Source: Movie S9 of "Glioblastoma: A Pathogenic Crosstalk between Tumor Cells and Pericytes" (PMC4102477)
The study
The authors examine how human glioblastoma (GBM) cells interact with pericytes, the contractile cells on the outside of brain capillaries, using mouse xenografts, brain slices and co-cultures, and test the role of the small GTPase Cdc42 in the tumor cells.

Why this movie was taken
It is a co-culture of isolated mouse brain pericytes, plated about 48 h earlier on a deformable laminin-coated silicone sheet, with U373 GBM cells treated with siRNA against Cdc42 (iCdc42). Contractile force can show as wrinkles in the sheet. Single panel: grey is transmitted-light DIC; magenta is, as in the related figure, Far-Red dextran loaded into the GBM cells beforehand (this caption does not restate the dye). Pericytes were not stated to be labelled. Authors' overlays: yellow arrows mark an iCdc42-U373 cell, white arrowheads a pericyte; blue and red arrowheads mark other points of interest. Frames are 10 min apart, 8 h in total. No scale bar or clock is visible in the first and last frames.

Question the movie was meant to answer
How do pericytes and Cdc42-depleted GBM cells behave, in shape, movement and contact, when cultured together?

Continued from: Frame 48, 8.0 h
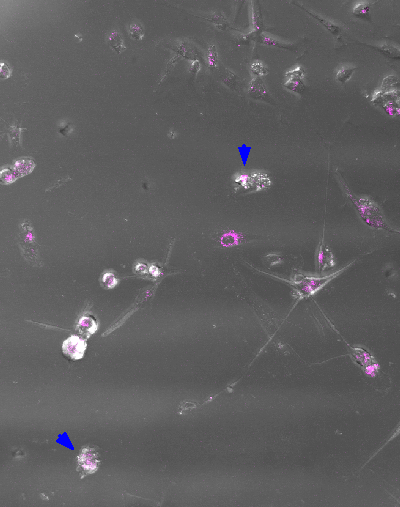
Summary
On this laminin sheet, movement depends on making and releasing adhesions, with probable actomyosin retraction, and cells repeatedly spread, polarize, round and touch. The marked iCdc42 cell stays compact, without a visible protrusion, and moves no more than the field drift until about 6.5 h. The marked pericyte does the travelling. It migrates away for about 3 h, linked on and off to the branched cell by a thin strand, clearest at 2.0–2.9 h. It reverses by 4.9 h, meets the branched cell's process again at 5.1 h, and trails a thread from it that parts at about 6.0 h. It reaches the tumor cell at 6.5 h. The touching pair jumps about two cell widths away and comes back (7.0–7.3 h); the tumor cell then turns ragged and dims to about half its dextran signal, and by 7.8–8.0 h the two form one granular, dextran-containing mass. The blue-marked mid-field body is already granular at 0 h and stays coherent. Elsewhere, dextran-positive cells extend processes, cluster, separate and divide (clearest at 0.9–1.0 h and 3.4–4.3 h). Long strands stay taut or recoil, showing tension, but no clear wrinkles report strong traction, although wrinkles are plain in the companion pericyte-only movie.

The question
Partly. In the marked pair, the iCdc42 cell is round and passive, while the pericyte migrates, makes contact (6.5–6.6 h), stays attached through an out-and-back movement (7.0–7.3 h) and merges with it in appearance (7.8–8.0 h). Engulfment by the pericyte is the likeliest reading: brain pericytes can be phagocytic (PMC10177553), and the companion movie of iCdc42-U87 cells is described by its authors as showing the same fate. Fusion, tight overlap or a dying pair remain possible in this projection. The early retreat and later approach do not establish attraction, and the 7.0–7.3 h excursion could be passive. Other dextran-positive cells protrude and migrate, so passivity is not universal if they are depleted. Without control-siRNA cells, knockdown measurements or a pericyte label, this movie cannot assign the behavior to Cdc42 loss.

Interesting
First, the final mass resembles the mid-field granular body, whose dextran-bright part abuts a granular part. In the companion iCdc42-U87 movie, a similar halo of granules surrounds dextran-bright tumor remnants, so both bodies here may be phagocytic pericytes handling tumor cells; confidence is moderate for the first and low to moderate for the second, whose capture was not filmed. The dextran dimming at 7.3 h, partly recovered at 8.0 h, could mix leakage with a change in height. Separate membrane labels, confocal stacks, acid-sensitive dyes, death reporters and phagocytosis inhibitors, with control siRNA, would test this.

Second, long strands bear tension, appear to guide cells, and one carries dextran specks (5.3 and 8.0 h). Tension is fairly well supported by straightening, breakage near 6.0 h and recoil; transport between cells is uncertain. Laser cutting, F-actin and microtubule labels, and photoactivated cargo could separate retraction fibers from open or active connections.

Third, several dextran-loaded cells apparently divide. One spindle rounds and divides by 4.3 h and its daughters respread. Earlier, a round cell splits by 1.0 h, and its daughters overlap briefly, reappear at 2.0 h and join a rosette. Residual Cdc42 or Cdc42-independent pathways could allow division and protrusion; in fibroblasts, lamellipodia depend on Rac and are not restored by Cdc42 (PMC3817791). Confidence in the divisions is moderate to high, but low for the cells' Cdc42 status. Single-cell knockdown measurement, a chromatin marker and siRNA-resistant rescue would test it.

